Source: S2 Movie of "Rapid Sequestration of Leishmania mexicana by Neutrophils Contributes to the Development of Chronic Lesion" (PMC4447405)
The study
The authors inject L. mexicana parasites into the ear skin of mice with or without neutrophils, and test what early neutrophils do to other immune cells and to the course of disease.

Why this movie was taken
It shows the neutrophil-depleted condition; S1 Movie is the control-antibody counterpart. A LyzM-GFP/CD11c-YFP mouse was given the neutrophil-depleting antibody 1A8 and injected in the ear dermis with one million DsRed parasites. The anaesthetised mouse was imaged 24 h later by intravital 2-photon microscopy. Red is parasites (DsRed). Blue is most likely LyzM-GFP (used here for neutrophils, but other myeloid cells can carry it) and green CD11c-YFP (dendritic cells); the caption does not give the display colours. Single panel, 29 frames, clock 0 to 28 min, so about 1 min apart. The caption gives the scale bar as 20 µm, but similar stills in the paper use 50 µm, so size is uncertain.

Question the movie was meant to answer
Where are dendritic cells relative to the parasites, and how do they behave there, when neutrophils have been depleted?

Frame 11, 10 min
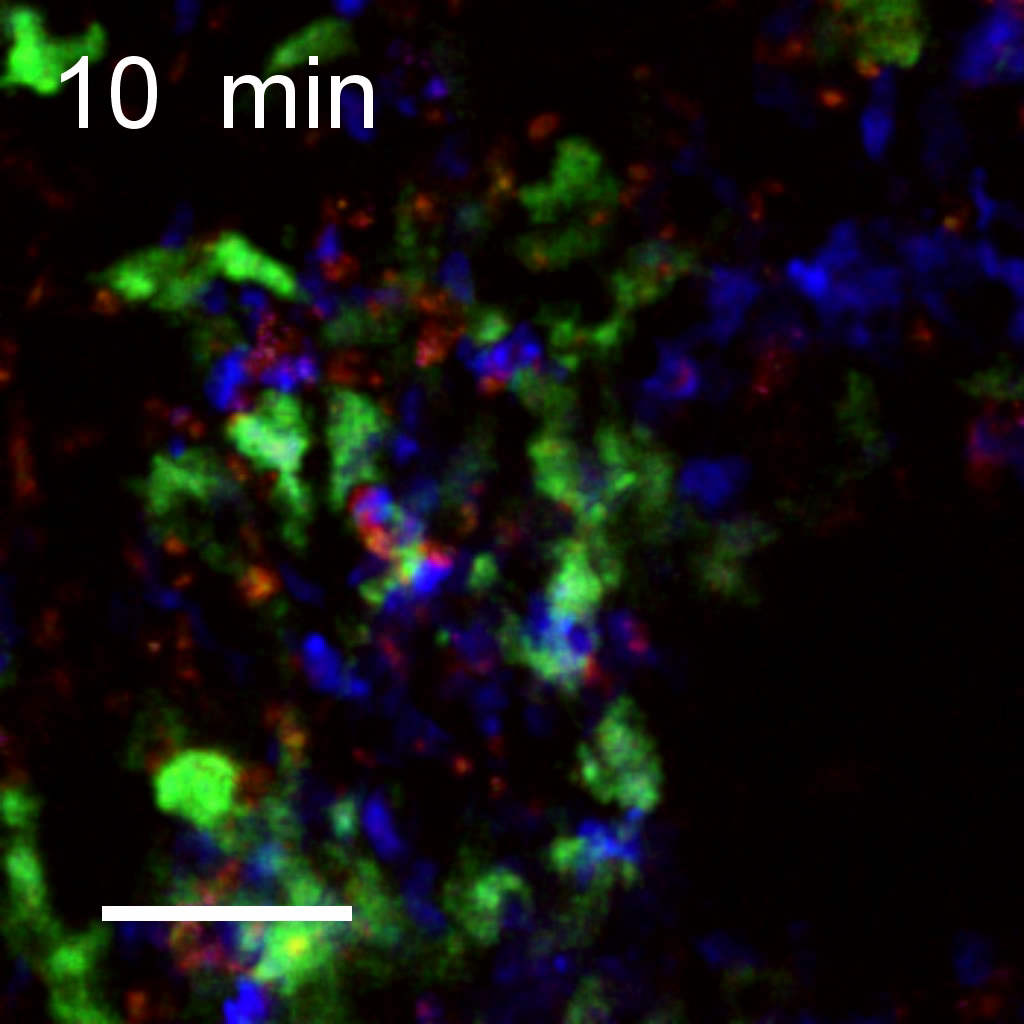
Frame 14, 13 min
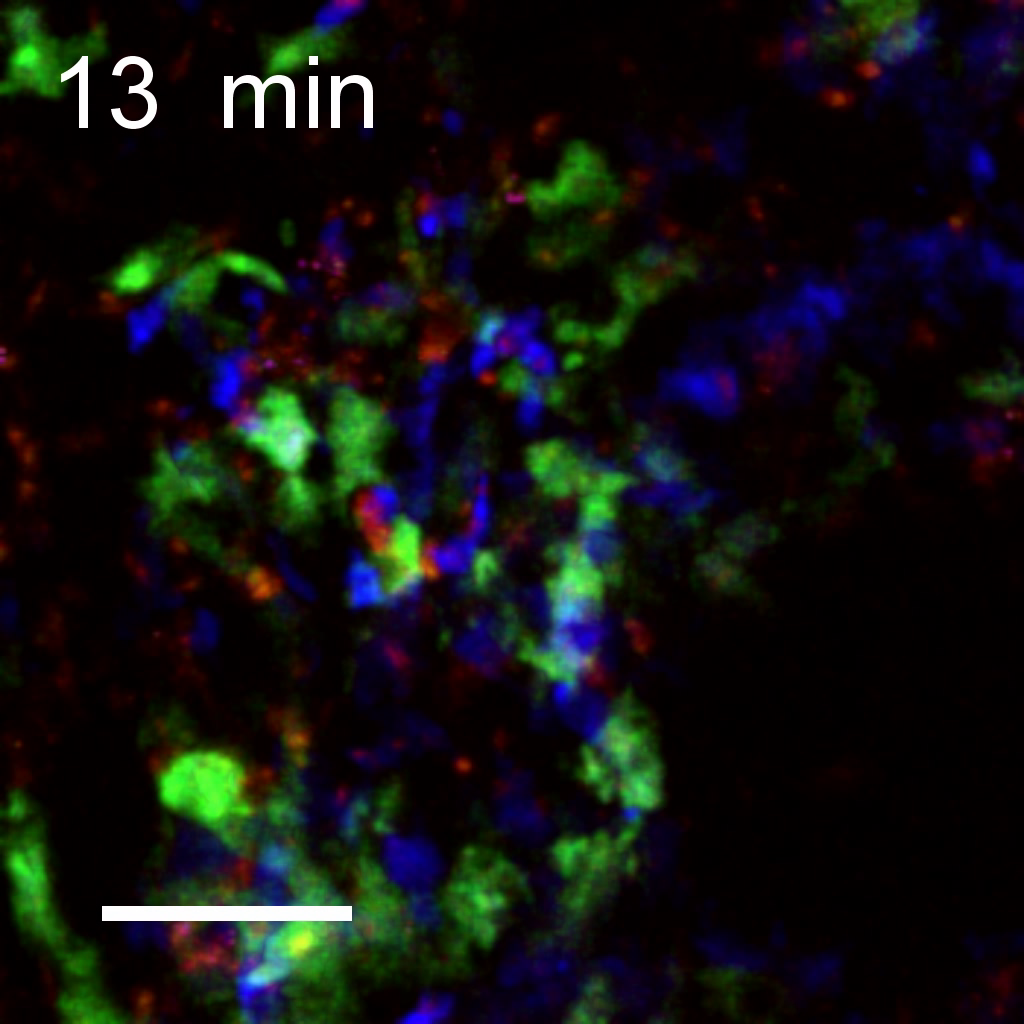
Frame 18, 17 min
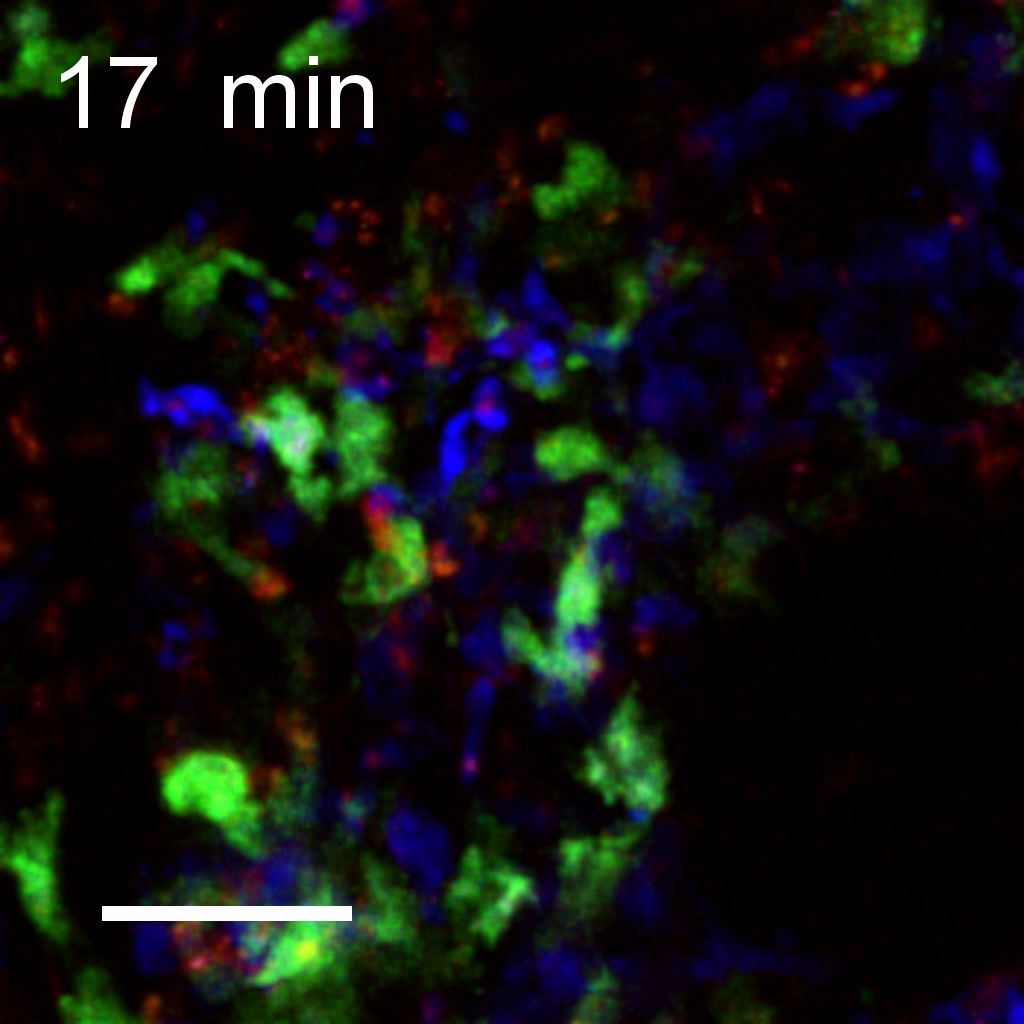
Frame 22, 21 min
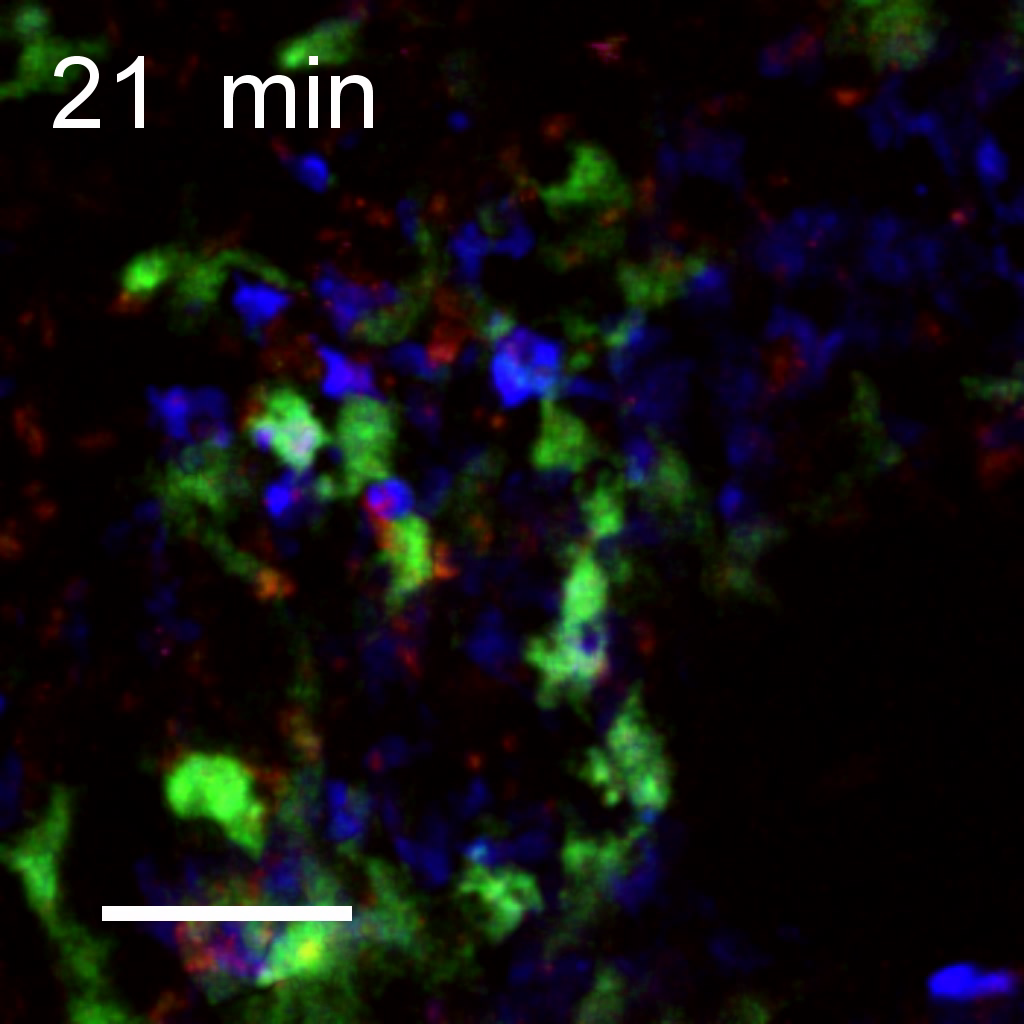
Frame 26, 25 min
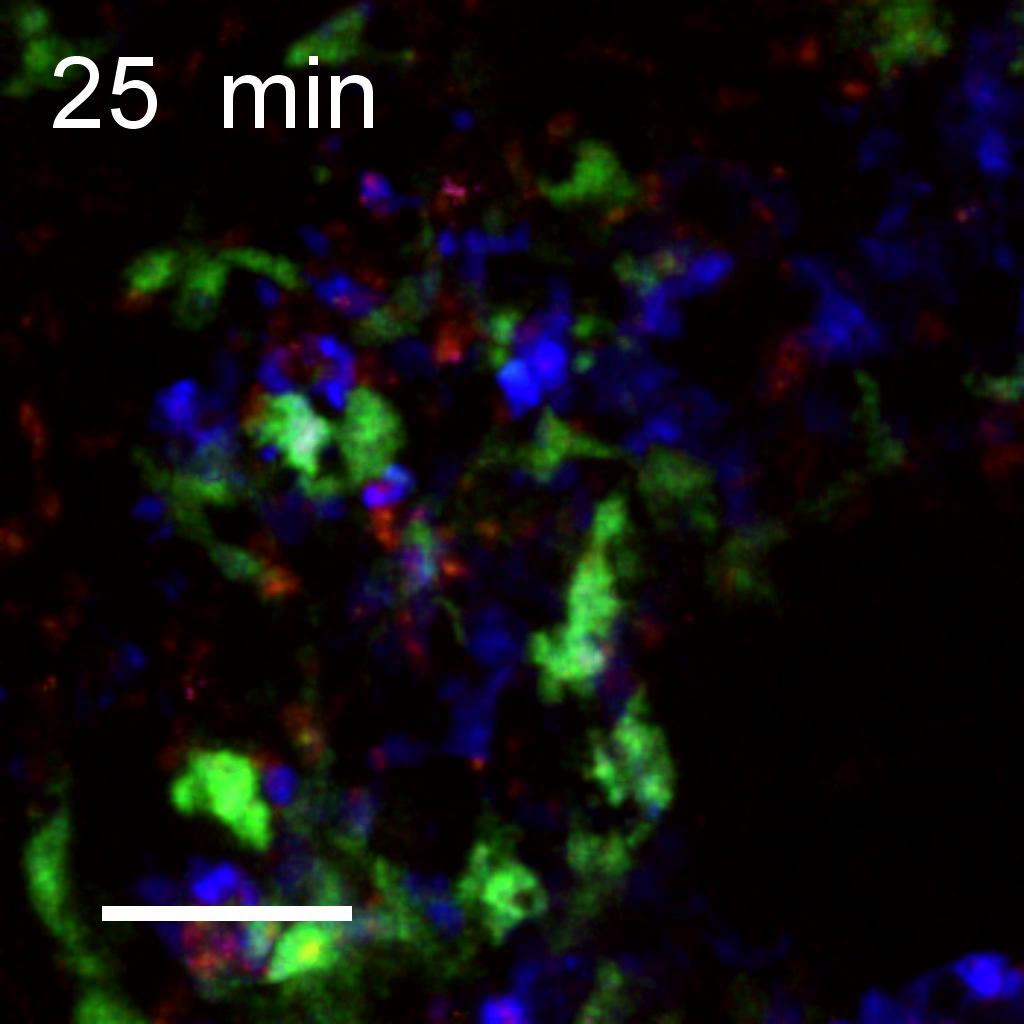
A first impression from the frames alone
A CD11c-YFP process appears to reach an initially bare parasite patch and hold it for the rest of the movie. Seen: in the first frames the DsRed patch sits apart from any distinct YFP outline. By about 13 min a thin oblique YFP process joins the left dendritic cell to the patch. From about 20 min the far end thickens into an elongated body abutting the DsRed, still there at 28 min. Inference: this may be directed dendrite extension followed by stable capture, or a cell sliding along a fixed track to a parasite. It would be one of the few de novo dendritic cell-parasite contacts in a movie where most contacts exist from the start, and the notes do not describe it. The patch looks slightly mixed with YFP early, so a dim process below threshold may already have been present.

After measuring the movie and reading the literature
Dendritic cell arm near parasites was already there
One faint dendritic cell arm brightens beside a stationary parasite clump, but it is dimly present from the first frames and a still of the same field in the paper already shows it running through the clump, so a new reach-and-hold event is not supported.

The decisive tests, z-slices showing whether arm and clump lie at one depth and whether the arm is continuous, cannot be run on this movie. The population test that could be run came out against the claim: green grew beside 1 of 34 green-poor parasite patches, with 3.4 expected from nearby control sites, and no excess was shown in S1, S3 or S4. The test misses weak arms, including this one.

What is seen is one arm in one movie. By frames 24-29 a thick YFP body abuts the DsRed clump, and the stretch just short of the clump has brightened about five-fold while whole-field green falls. So the brightening is not gain, bleaching or bleed-through. It is locally unusual, but one of nine dim regions that brighten while 23 bright ones fade.

The bare start was misread. A dim arm lies along the same line from the first frames, and only a gap of a few micrometres closes at about frames 9-14. More tellingly, the neutrophil-depleted panel of Fig 5B is the same field, matching the first frames best, and it shows a green arm passing through this clump and beyond. The panel is brighter and gives neither time nor depth, so it may be another projection or moment. Either way, YFP was already at the clump in the authors' own still.

Holding is adjacency. The clump's green-to-red ratio does not rise, though most other patches lost green, so some YFP there throughout is possible. The bright body's centre ends further from the clump than a few minutes earlier.

The cause is untested. A slow depth change is plausible, since a strand beyond the clump comes and goes and a neighbouring red patch nearly vanishes. Against a uniform focus shift, successive frames correlate steadily, few red patches change strongly, and drift is mostly before the brightening. A cell filling out an existing process fits about as well. Fresh directed extension is least likely.

The paper reports more YFP around parasites and slower dendritic cells near them after depletion; I found no passage on process growth. The nearest work I opened (PMC2583051) showed CD11c-YFP dermal cells extending processes up to 50 micrometres to engulf L. major. Nothing beyond that is demonstrated here. The best reading is an existing process whose visibility changed.

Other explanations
(1) Directed new dendrite extension and stable capture: about 0.1. For: local gap closes in frames 9-14 and adjacency lasts 14 or more min; the rise is locally unusual (top 0.9% of matched pixels). Against: Fig 5B, dim early arm, small advance, no rise in patch green/red, late shift of the body away from the patch, no excess beside parasites (1 of 34 against 3.4 expected).
(2) Whole-field focus shift affecting everything alike: not supported as stated. Most red patches fade modestly (median log2 -0.18; 5 of 74 fall more than 4x, 2 rise more than 1.5x), and lateral drift (44 px) is mostly before frame 8, whereas most brightening is later. A local or tilted depth shift remains possible: a red patch beside the arm falls 159 to 20 while the target falls 190 to 125. That loss could also be parasite movement or uptake.
(3) Bleed-through, gain or bleaching: below 0.03.

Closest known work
Nearest: PMC2583051 (opened, passages): dermal DC processes in CD11c-YFP mouse ear extend towards L. major at about 2.5 um/min, up to 50 um, engulf and often retract; DCs arrest; uptake independent of neutrophils. Same: reporter, tissue, process at parasite. Differs: L. major, first hours, individual parasites, clear extension and engulfment; here L. mexicana, 24 h, static patch, at most a few um. What is left as new: nothing demonstrated. PMC3280984 (opened, passages): DCs acquire L. major mainly via infected neutrophils. PMC7660907 (opened, passages): resident macrophages acquire parasites from neutrophils; more infected mo-DCs after depletion. PMC8172142 (opened, passages): review citing pseudopod capture. PMC3475671 (not opened, abstract opening only): limited monocyte and mo-DC recruitment by L. mexicana.

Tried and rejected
Gain, bleaching and bleed-through as causes: rejected. First patch-versus-random test used a cut-off of 8 that the target missed (3.0 to 9.3). Second used 5 with local controls; the target still missed it (4.9 to 8.5, gain 3.6), so the test speaks only to stronger arms. Painted arms were detected in main (15 vs 8.7, p 0.018), S1 and S3, not S4. My earlier argument that constant patch green/red excludes YFP at the patch was weakened by a check. Uniform focus shift not supported by frame correlations or red patches. Tests that could not be run: z-slice continuity, depth of arm versus patch, and timing of the Fig 5B still.

